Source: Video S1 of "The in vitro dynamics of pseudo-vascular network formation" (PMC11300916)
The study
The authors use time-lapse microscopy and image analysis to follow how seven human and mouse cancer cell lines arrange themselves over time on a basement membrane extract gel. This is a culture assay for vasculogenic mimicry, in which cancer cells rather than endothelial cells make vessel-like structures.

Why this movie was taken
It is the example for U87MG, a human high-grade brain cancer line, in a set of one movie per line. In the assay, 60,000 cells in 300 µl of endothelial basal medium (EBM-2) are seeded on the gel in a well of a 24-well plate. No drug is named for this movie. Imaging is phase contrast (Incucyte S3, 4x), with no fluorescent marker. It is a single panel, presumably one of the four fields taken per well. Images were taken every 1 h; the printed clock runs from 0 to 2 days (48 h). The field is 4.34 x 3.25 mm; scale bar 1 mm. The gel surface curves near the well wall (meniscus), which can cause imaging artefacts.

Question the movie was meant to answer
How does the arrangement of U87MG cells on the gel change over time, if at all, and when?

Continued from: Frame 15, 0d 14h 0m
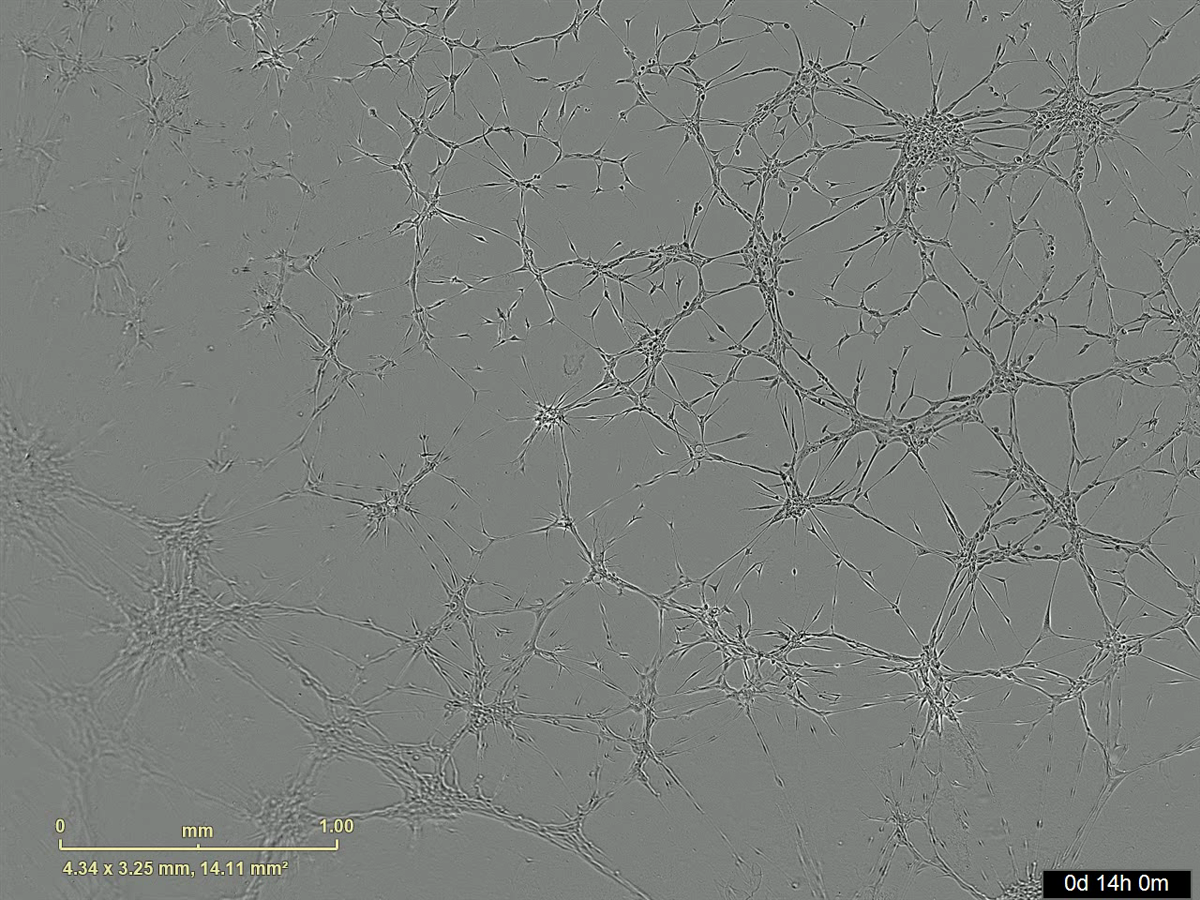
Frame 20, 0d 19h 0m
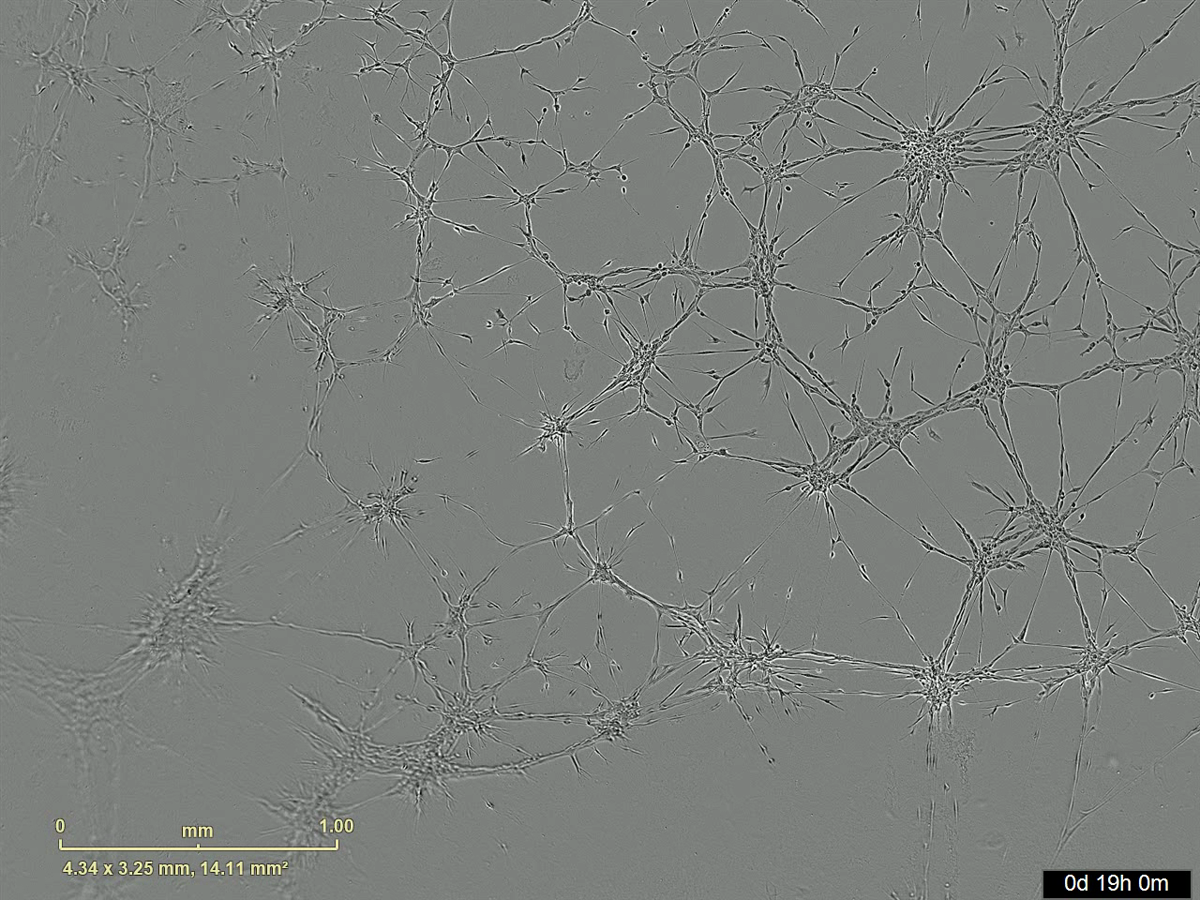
The glioma network is now under enough tension to tear at its crowded margins while it tightens elsewhere. Near the presumed meniscus, a cord leading out of view lets go by 15 h, and the remaining strand swings in toward a neighbouring node. By about 17 h, the main cable between the large aggregate and the next hubs has parted, leaving a splayed free end and a denser aggregate that thinner strands still join to the mesh. This retraction fits actomyosin tension exceeding cell–cell or cell–gel adhesion. Along the lower edge, strands running toward cells out of view are drawn into long tethers with few cells.

In the well-resolved mesh, contraction is steadier. Two neighbouring hubs close the loop between them into a thick bridge, another hub is drawn toward its adjoining cord, and paired strands along the lower edge merge into a nearly straight cable. Surviving cords thus probably carry more load.

Sparse stars continue to link, with one joining a longer chain. The mesh persists, but collapse has begun locally, earliest where cells were crowded.

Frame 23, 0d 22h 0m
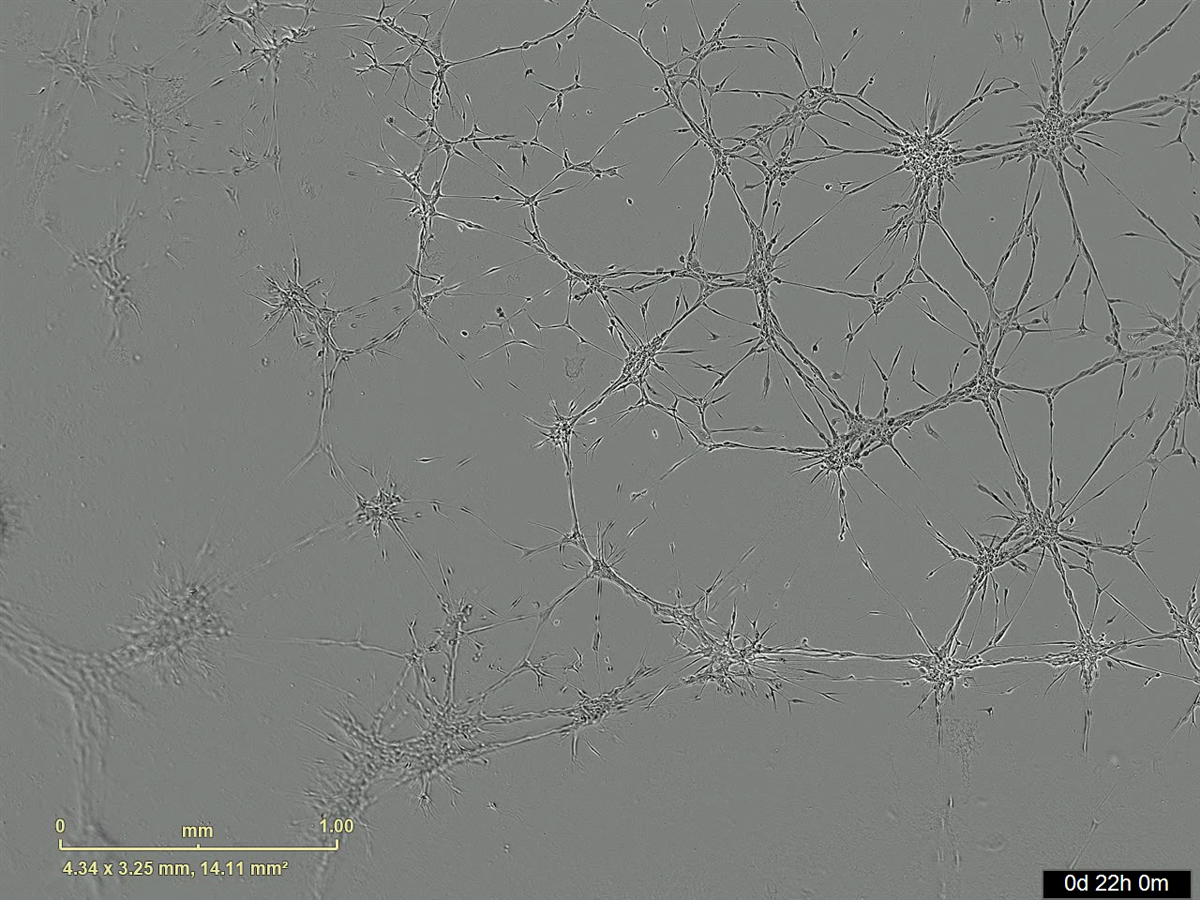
The glioma network is now breaking where bridges are thin while its surviving hubs condense, so contraction outpaces new linking. In the crowded area near the presumed meniscus, the strand joining the large aggregate to the nearest node narrows to a thread by 20 h and is open by 21 h, leaving a free end. Relieved of part of that pull, the aggregate rounds up, and the hub on its other side draws closer. It is not yet free: a fainter strand still runs from it to a small star-shaped hub at 22 h.

In the well-resolved mesh, two neighbouring hubs approach steadily over three hours and nearly fuse. Their outer cords stay attached, which suggests sustained actomyosin tension along a shared cable rather than a sudden snap.

Sparser parts are now affected too: a thin link from one chain to the main mesh disappears, and few new links replace it. Few-cell bridges probably fail first because little adhesion shares the load. The thicker cords still hold the overall mesh together.

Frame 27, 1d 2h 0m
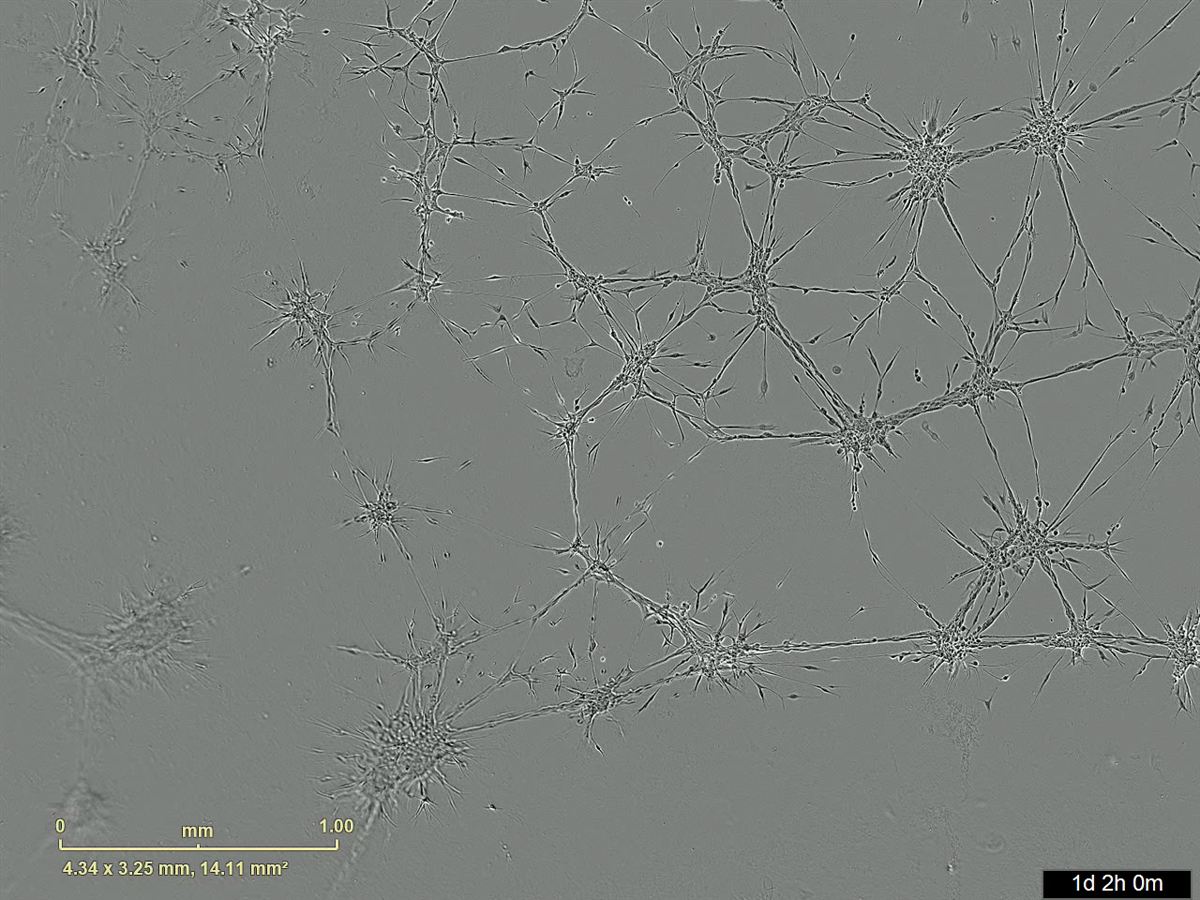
The glioma network is now shifting from widespread breakage to slower compaction, with most thick cords still holding. The two hubs that were nearly fused at 22 h have merged into one rounded, spiky node with its main cords attached. Toward the meniscus, a stretched two-part aggregate gathers into a single dense clump, mostly by 24 h.

The tethers running out of view below the lower hubs disappear by about 1d 1h, and these hubs move inward by 40 to 80 µm. A stippled patch in the gel beneath them shifts the same way by about 35 µm while marks elsewhere stay put, so the cells probably drag the gel surface with them. A three-way junction beside one hub slides steadily toward it, about halving its distance, and the paired strands along the lower edge reduce to one straight cable. The cords running down from that hub to the lower cluster grow thinner, so they may be the next to weaken.

Losses remain local: a sparse chain thins and appears to open, and the strand from the left-behind aggregate to the star-shaped hub parts by 1d 2h. A meniscus-side branch gathers into a separate clump hanging from a thin strand.

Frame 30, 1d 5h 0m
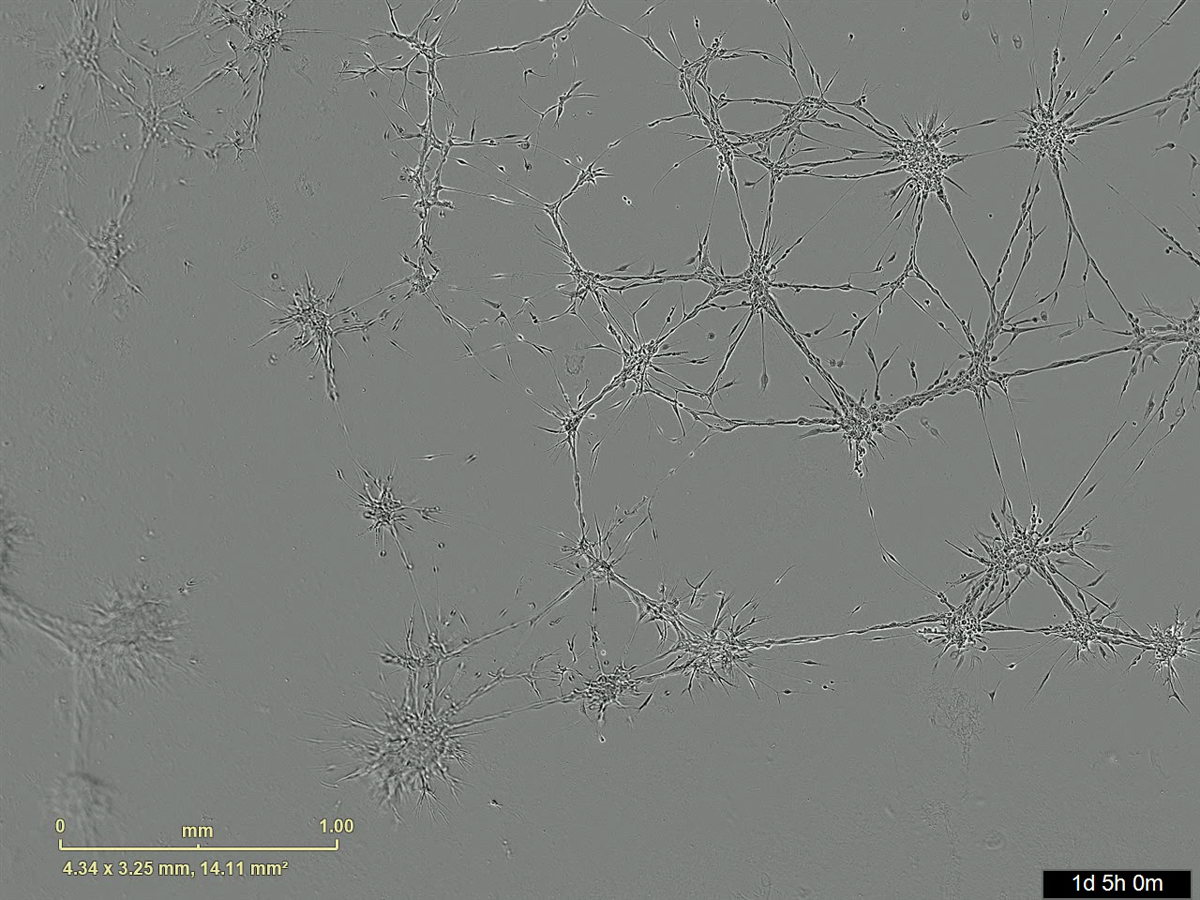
The glioma network is now compacting slowly, with tension unbalanced wherever a bridge fails. The dense clump that gathered toward the presumed meniscus loses its downward tail between 1d 2h and 3h, then rounds up into a large aggregate, as if released from that pull. A sparser hub's free arm instead shortens steadily over three hours, which fits active retraction more than elastic recoil.

Even a robust link is failing: the thick bridge between two large upper hubs thins to fine threads while both hubs persist. Its cells have probably been drawn into the hubs. The downward cords flagged in the last note are also thinner, supporting that prediction, and the sparse link to a neighbouring chain is reduced to scattered cells.

Along the lower edge, one hub moves inward toward its larger neighbour and tilts the attached cable without breaking it. The parallel strands of the central cord draw closer together. The mesh survives, but increasingly as clumps held by fewer cords, probably because contractile pull outlasts adhesion.

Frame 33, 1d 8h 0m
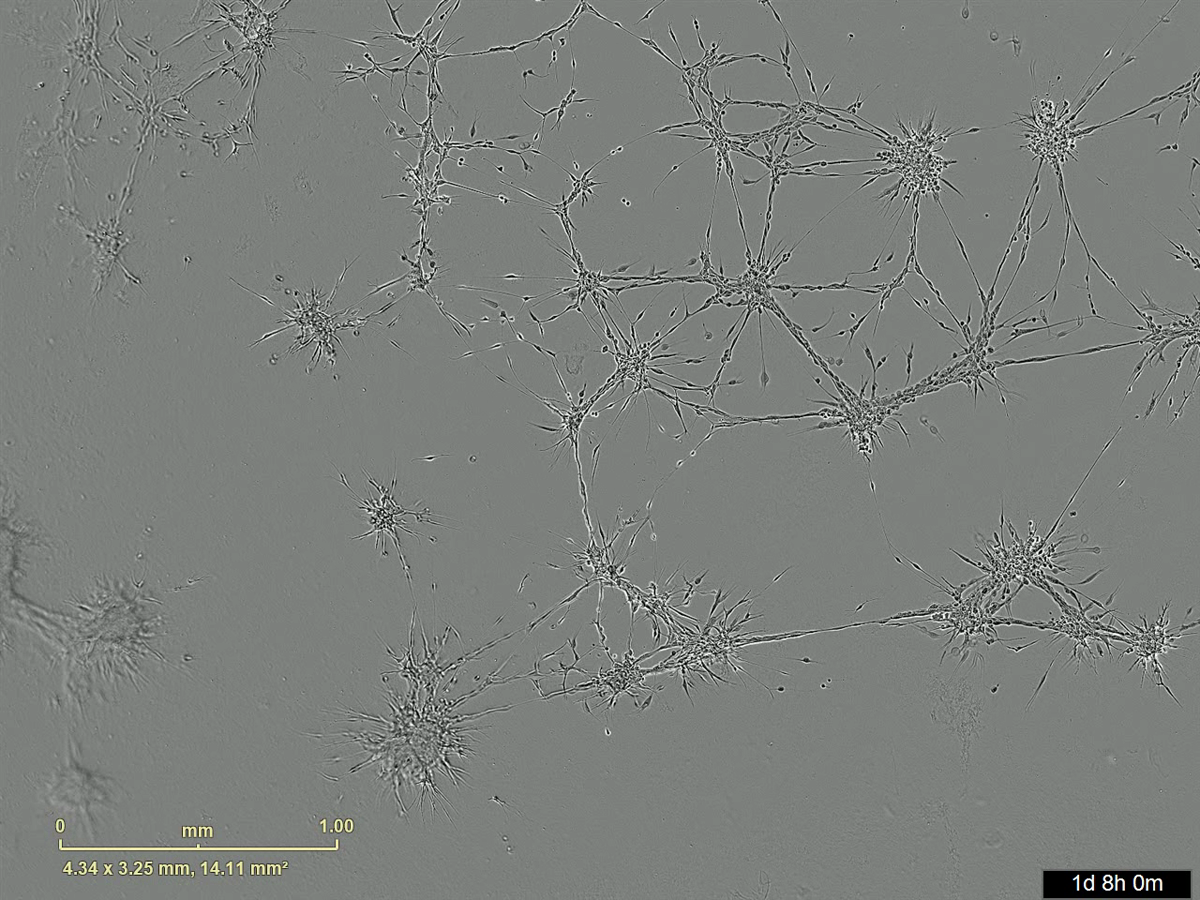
The glioma cells are still shedding their thinnest bridges and compacting what remains, so the mesh is separating into groups of hubs. One of the two threads left between the large upper hubs is gone by 1d 6h, but a single cell still spans the gap with fine processes. The thinned downward cords from the main mesh to the lower cluster part by 1d 7h to 8h, bearing out the earlier prediction. The gap between that cluster and the mesh hub above then widens by roughly 60 µm and its outermost hub is drawn inward, as expected if actomyosin tension is less opposed. One chain of a few cells still ties the two together.

The sparser hub's free arm finishes shortening over about two hours and the hub becomes star-shaped, which again favours active retraction over a snap. Along the lower edge, a strand toward the big aggregate appears to part, while the hub at its other end moves closer to its neighbour and their shared cord thickens.

The long lower cable still holds, though it is thinner, and so do the paired cords below the upper hub group. Near the presumed meniscus, the strand to the separate clump can still be traced.

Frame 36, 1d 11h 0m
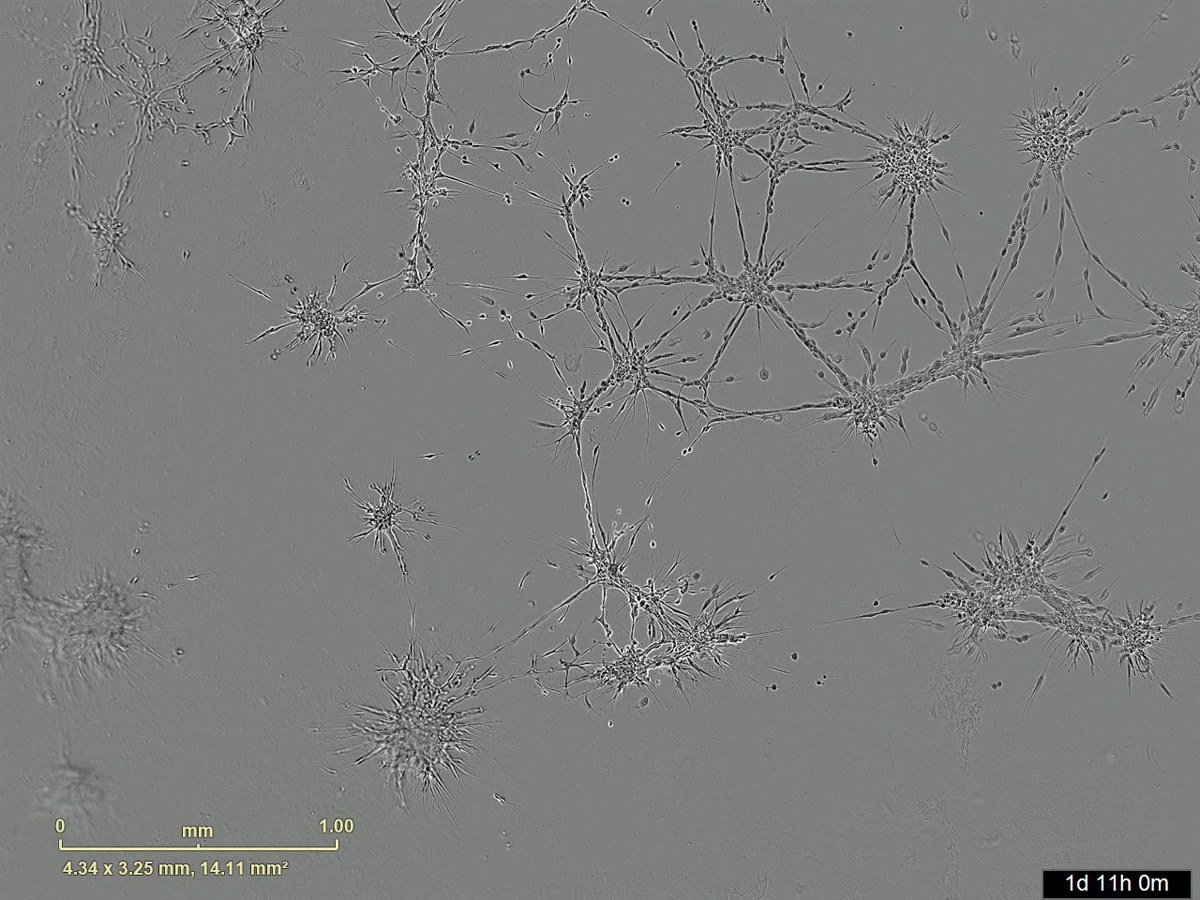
The glioma network is now losing a cord that was several cells thick, as its cells gather into the hubs at either end. The long lower cable narrows in the middle by 9 h, is down to about one cell and fine processes by 10 h, and is a barely visible thread by 11 h. Neither hub recoils sharply, so cells probably crawled or were pulled off the cable before it could snap. My earlier view that this straight cable would hold because many cells shared the load was too optimistic.

Clusters compact as their outside links weaken. At the cable's far end, the hubs draw together and narrow the loop between them, and their thin strand toward the upper mesh loses its far attachment and shortens, mostly after 9 h. The satellite hub merges steadily into the large aggregate, which becomes one rounded, spiky mass. Actomyosin contraction and cell–cell cohesion would explain both.

In the upper mesh, the one-cell thread between the two large hubs lets go by 11 h and its cell draws back into a hub, while the paired cords below the upper hub group persist, probably because several anchors balance the tension there. Around the sparse chain, about a third of the loose cells are now round rather than spindle-shaped, up from about a sixth at 1d 5h, so some are losing their grip, dividing or dying.

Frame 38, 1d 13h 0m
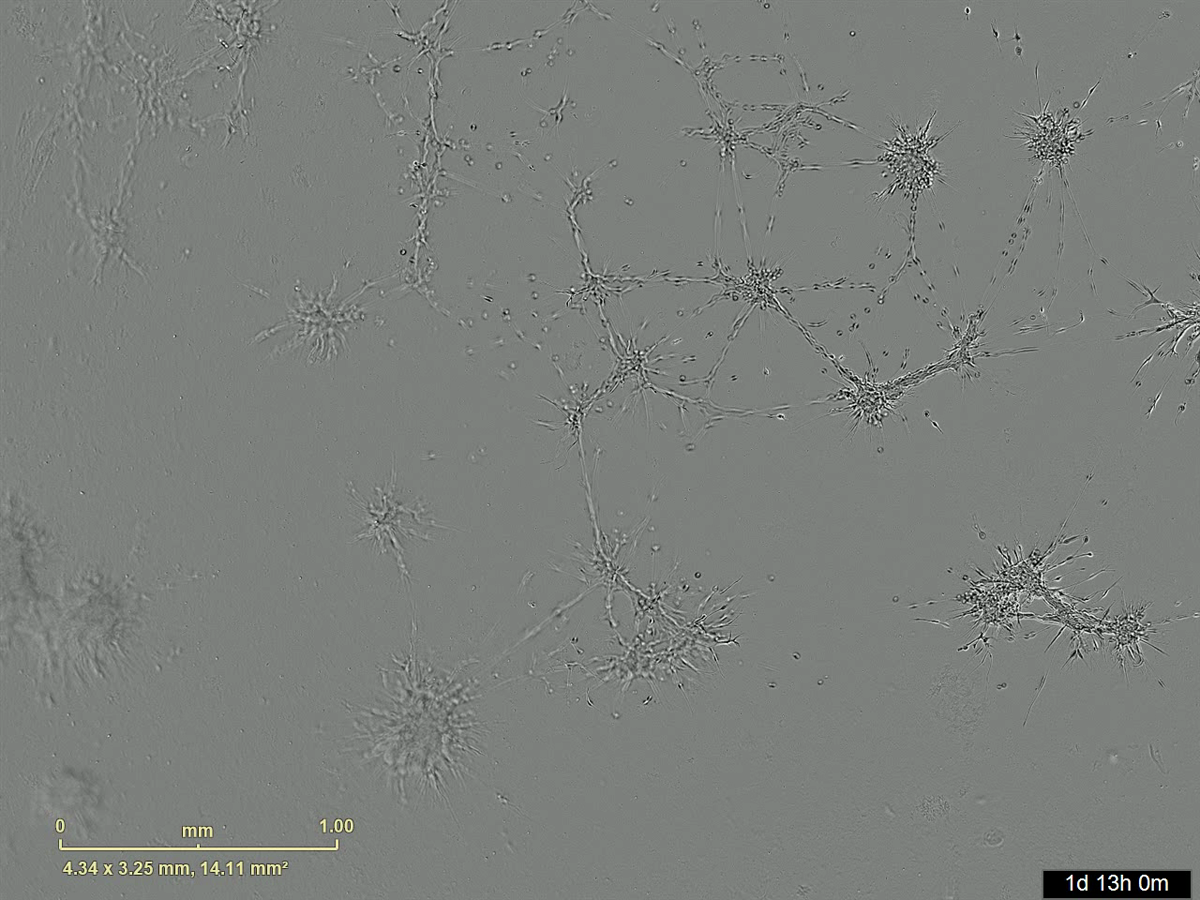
The glioma network is now mostly holding its layout, with slow contraction continuing where tension is least balanced. Up to 12 h, the hubs and most upper cords keep their positions. The broad bridge between the two lower hubs of that mesh shortens slightly, probably as actomyosin pulling and cell–cell adhesion compact it; refocusing may account for part of its narrowing.

On the former long lower cable, a cell on its remaining arm moves toward the adjoining cluster by 12 h, while a cell left near the far side barely moves. This suggests local retraction of a released end. By 13 h I see no continuous thread between them.

The paired cell outlines and faded processes at 13 h fit a focus change, so they do not show rounding, death or mass detachment. The paired cords below the upper hub group still appear to persist. The cord toward the outer hub seems interrupted, but its loss needs confirmation in sharper frames.

